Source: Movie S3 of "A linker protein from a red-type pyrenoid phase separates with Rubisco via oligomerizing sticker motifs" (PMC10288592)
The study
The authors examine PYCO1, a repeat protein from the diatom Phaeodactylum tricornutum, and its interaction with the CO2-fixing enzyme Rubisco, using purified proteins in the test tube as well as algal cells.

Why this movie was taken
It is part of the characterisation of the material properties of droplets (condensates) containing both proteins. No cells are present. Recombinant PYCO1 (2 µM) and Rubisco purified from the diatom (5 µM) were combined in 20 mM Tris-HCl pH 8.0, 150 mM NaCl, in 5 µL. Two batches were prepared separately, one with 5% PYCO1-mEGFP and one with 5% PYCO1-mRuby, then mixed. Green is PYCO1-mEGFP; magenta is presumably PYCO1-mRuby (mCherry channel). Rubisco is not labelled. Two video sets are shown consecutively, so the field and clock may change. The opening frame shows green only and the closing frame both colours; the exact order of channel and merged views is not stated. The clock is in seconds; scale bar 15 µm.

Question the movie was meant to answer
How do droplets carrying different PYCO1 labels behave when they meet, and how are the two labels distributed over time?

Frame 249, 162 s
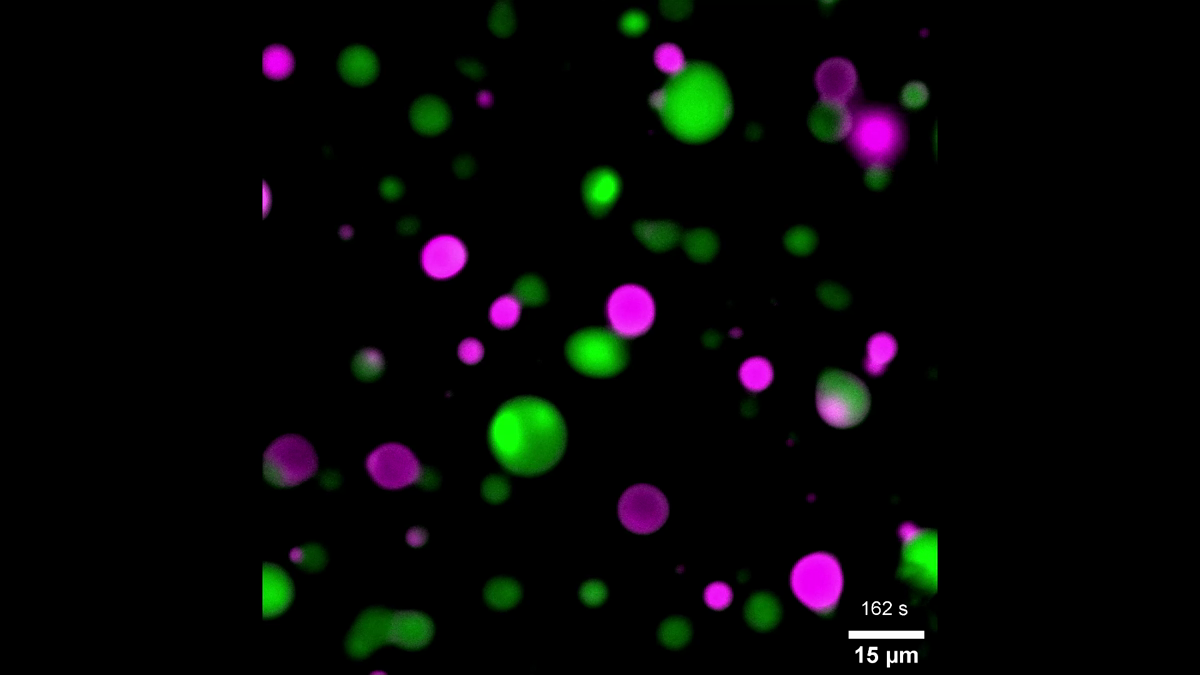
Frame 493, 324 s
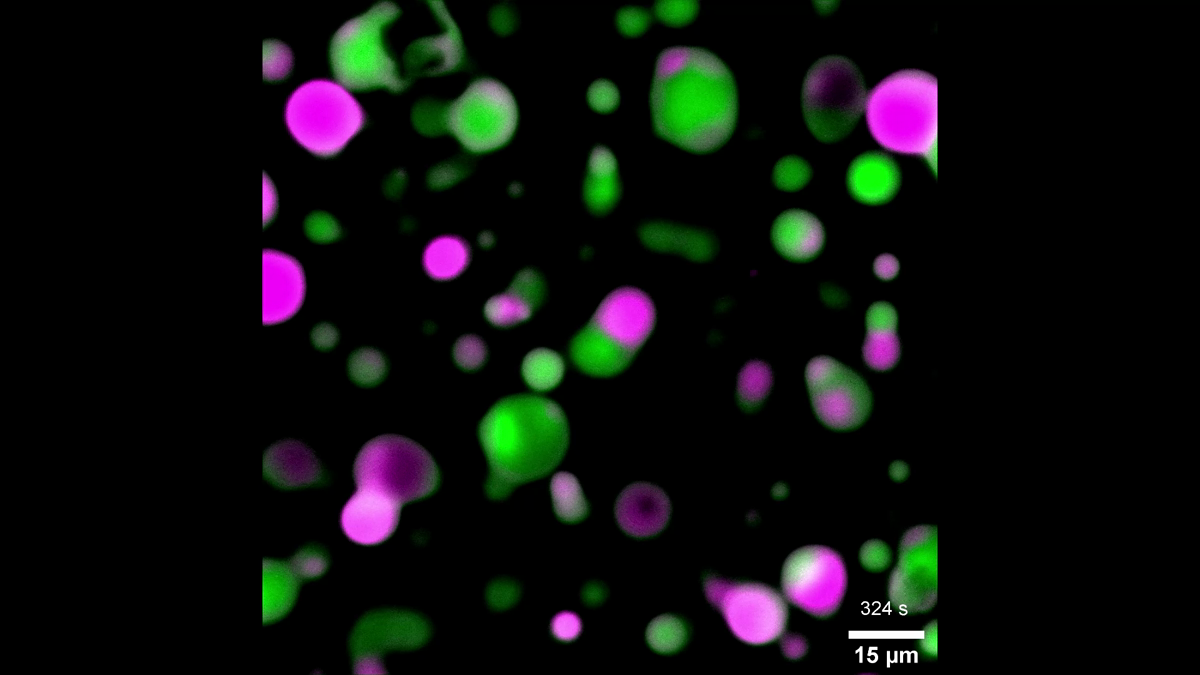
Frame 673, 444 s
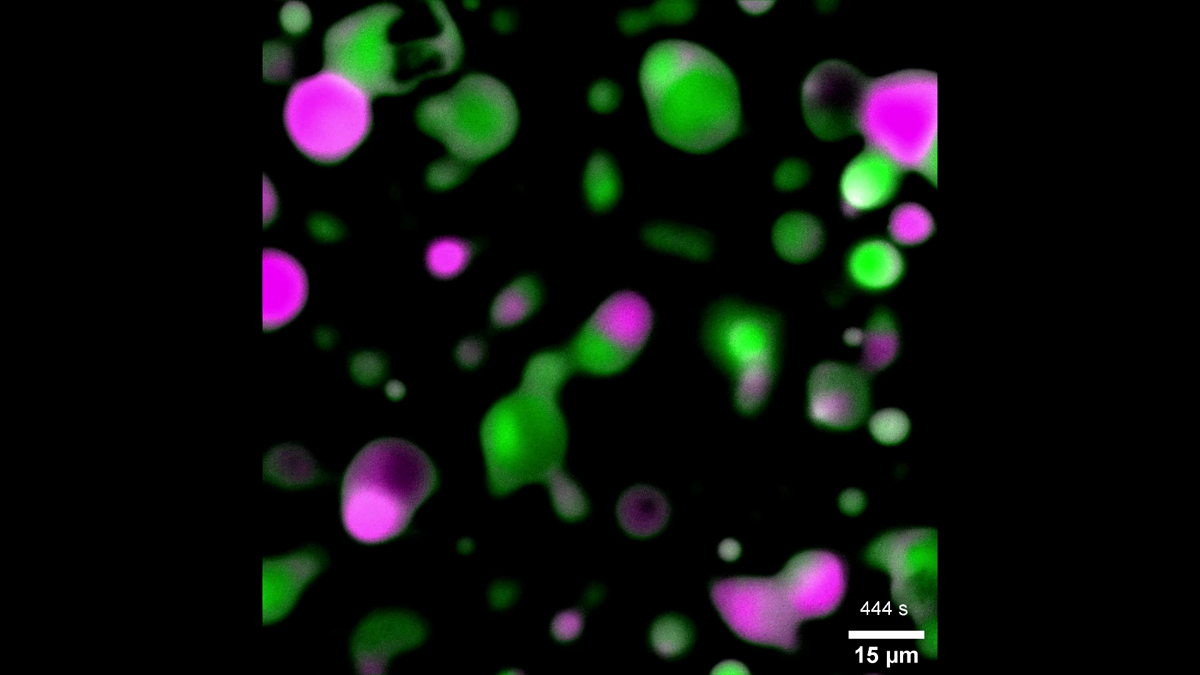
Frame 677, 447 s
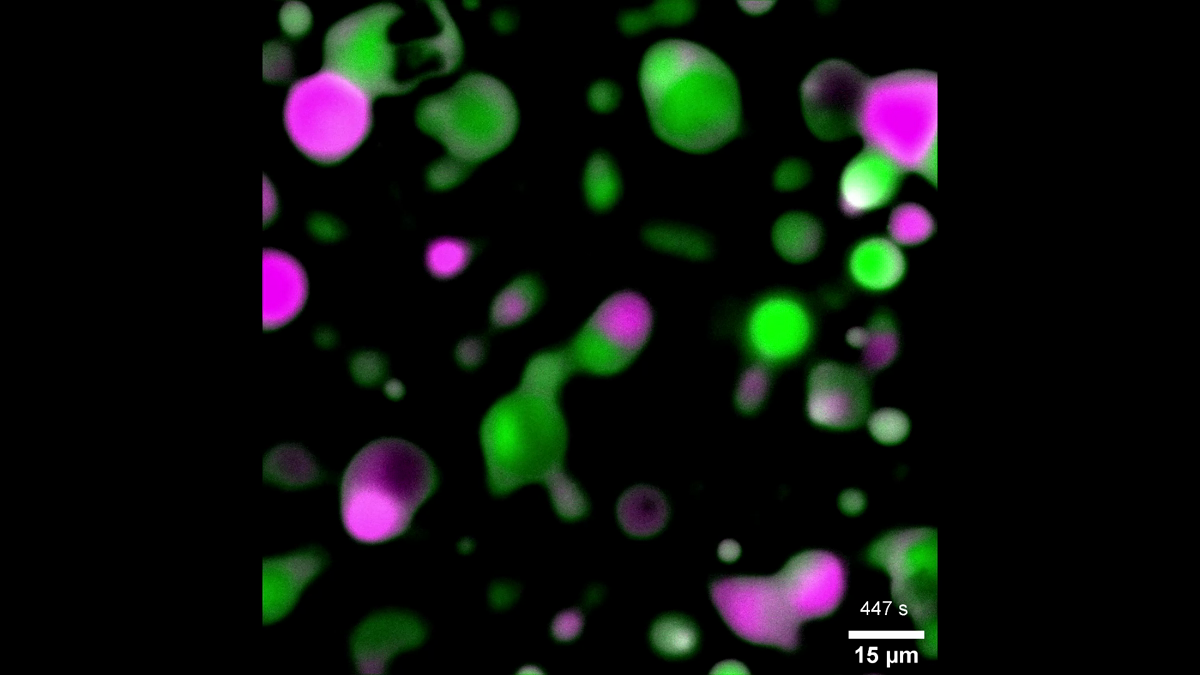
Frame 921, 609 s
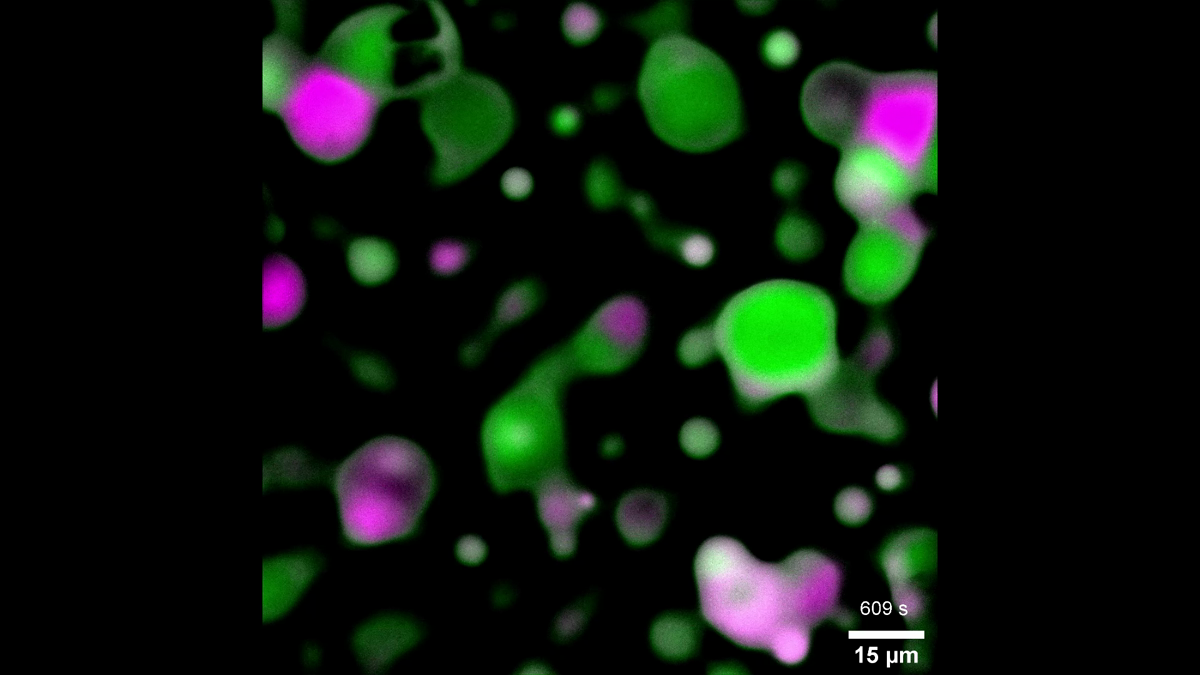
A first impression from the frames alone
Dim mRuby droplets develop a concentric dark core that neither label refills, while the rim gains mEGFP. Seen: the isolated droplet keeps its size, gains an mEGFP-bearing rim that thickens inward and darkens smoothly in its core, with no visible fusion until a small droplet touches it near 475 s. The upper-right droplet shows a similar dark core beside a still-bright mRuby neighbour. Inference: uptake from solution limited by very slow internal diffusion, together with bleaching of the unrefilled core, fits best. The alternative is a real loss of PYCO1 from the core, either hollowing or a Rubisco-rich, PYCO1-poor centre. The diffuse edge differs from the sharp dark cores of the second sample. The inward front could measure PYCO1 transport without a bleaching laser.

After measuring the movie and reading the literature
Slow green uptake surrounds a fading droplet core
A red-labelled protein droplet slowly takes up green-labelled protein from its edge, an exchange the paper already reports, while an off-centre spot in its red signal fades faster than the rest; that faster fade was clean in only one droplet and its cause cannot be told from this movie.

What could not be tested comes first: Rubisco is unlabelled, there is no z-stack and no mRuby-only bleaching control. The cause of the core fade therefore stays open.

PYCO1 links Rubisco into droplets and moves slowly in them when Rubisco is abundant. The first reader saw a dim mRuby droplet gain a green rim while its core darkened, and proposed slow uptake plus bleaching.

The rim is seen. Before visible fusion, mEGFP rises smoothly around the isolated droplet and works inward. A no-diffusion model misses by 12 counts; diffusion near 0.01-0.02 µm²/s fits to about 2. I fitted one droplet. At 209 s, 6 of 12 large mRuby blobs have a near-complete rim around a darker green core, and 6 do not. mRuby in the fitted droplet does not accept the same diffusion coefficient.

Several parts need correcting. The outline grows from 7 to 11.7 µm as the droplet lands. The core is off-centre and already dimmer on arrival. mEGFP does reach it from about 350-400 s. The upper-right droplet is fused almost from the start.

The core fades at 7.2e-3 per second at 167-289 s while mRuby beside it fades at 2.4e-3. Of three usable dim droplets only this one shows the excess; patches in the other two fade at 3.0-3.6e-3. Early on, in-plane contrast grows in absolute counts (slope 1.20), which uniform bleaching cannot do with any constant offset. Refill of the surround could, but the bright annulus is an in-plane maximum whose peak moves inward. Supply from outside the plane remains possible.

Fig. S5F prints DIC of this field: the droplet is a bead at about 171 s and a flat disc at about 290 s, with no obvious vacuole. An mRuby-poor zone revealed by flattening is my leading candidate, but only at about 40%. Two comparisons count against it: a second droplet that flattens likewise has no focal fade, and one already flat fades as much as the others. Bleaching plus refill has about 25%, real PYCO1 loss about 15%.

The paper already reports slow invasion by PYCO1-GFP with a visible rim (Fig. 4E) and a 9 min FRAP half-time. Profile-based diffusion measurement is established. What remains is an unremarked fast core fade in one droplet, of unknown cause. Interest is low.

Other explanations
For the excess core fade: 
Bleaching plus slow rim refill (first reader), about 25%. For: general mRuby decline everywhere, including a flat droplet; some interior pixels elsewhere lose 6-8e-3 per s. Against: core loses 7.2e-3 per s while the annulus and two other dim droplets lose 2.4-3.6e-3; the annulus, an in-plane maximum, stays at 133-138 for about 60 s while the core falls about 25 counts; shared fit never makes the core minimum (rms R 4.4); mRuby peak moves inward from about 1.75 to at least 2.25 µm. Supply from above or below the plane could rescue it.
Real PYCO1 loss or a Rubisco-rich centre, about 15%. For: focal, faster than the surround, not shared by droplets that flatten likewise. Against: n = 1; Rubisco unlabelled; no inner boundary in low-resolution DIC.
Vacuole or out-of-focus inclusion, about 10%. Against: diffuse edge, no hole seen in DIC. Remainder, about 10%: other.
For the rim: a fusing shell or droplet above is disfavoured before about 455 s by smooth all-round growth, not strictly excluded without z.
Display clipping alone is rejected for the fade: uniform bleaching with any constant offset gives slope below 1, observed 1.20. Clipping does exaggerate the empty green core.

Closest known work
Nearest: PMC10288592 (source, opened): Fig. 4E is the same inward rim of PYCO1-GFP with a dark centre, same proteins. Left as new: only the unremarked fast fade of the mRuby core, in one droplet. PMC8580480 (opened): internal diffusion from radial profiles using the concentration measured just inside the interface; the same analysis as the proposed front method, but after bleaching and in other condensates. PMC6265248 (opened): EPYC1-Rubisco droplets rapidly labelled by GFP fusions added 3 min after formation; same kind of test, fast not slow. PMC10275875 (opened): enzyme-driven vacuoles in DNA droplets; different mechanism. PMC12594852 and PMC13645380: openings only, hollow co-condensates and limits on condensate exchange.

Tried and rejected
Joint diffusion-plus-bleaching fits, 2D and 3D, with and without offset: no shared parameters reproduce both labels. Per-label fits: mEGFP diffusive; mRuby best with little diffusion. Pixel regression: rejects uniform bleaching with constant offset. Does fading track flattening? No: an already flat droplet fades as much, and another flattening droplet has no focal fade, so my earlier 60% for flattening was lowered to 40%. Survey of mRuby rates: medians slower than the core, but some pixels reach its rate. Saturated bright droplets as bleaching controls: unusable. Movie S2: not a matched control. A check was empty.

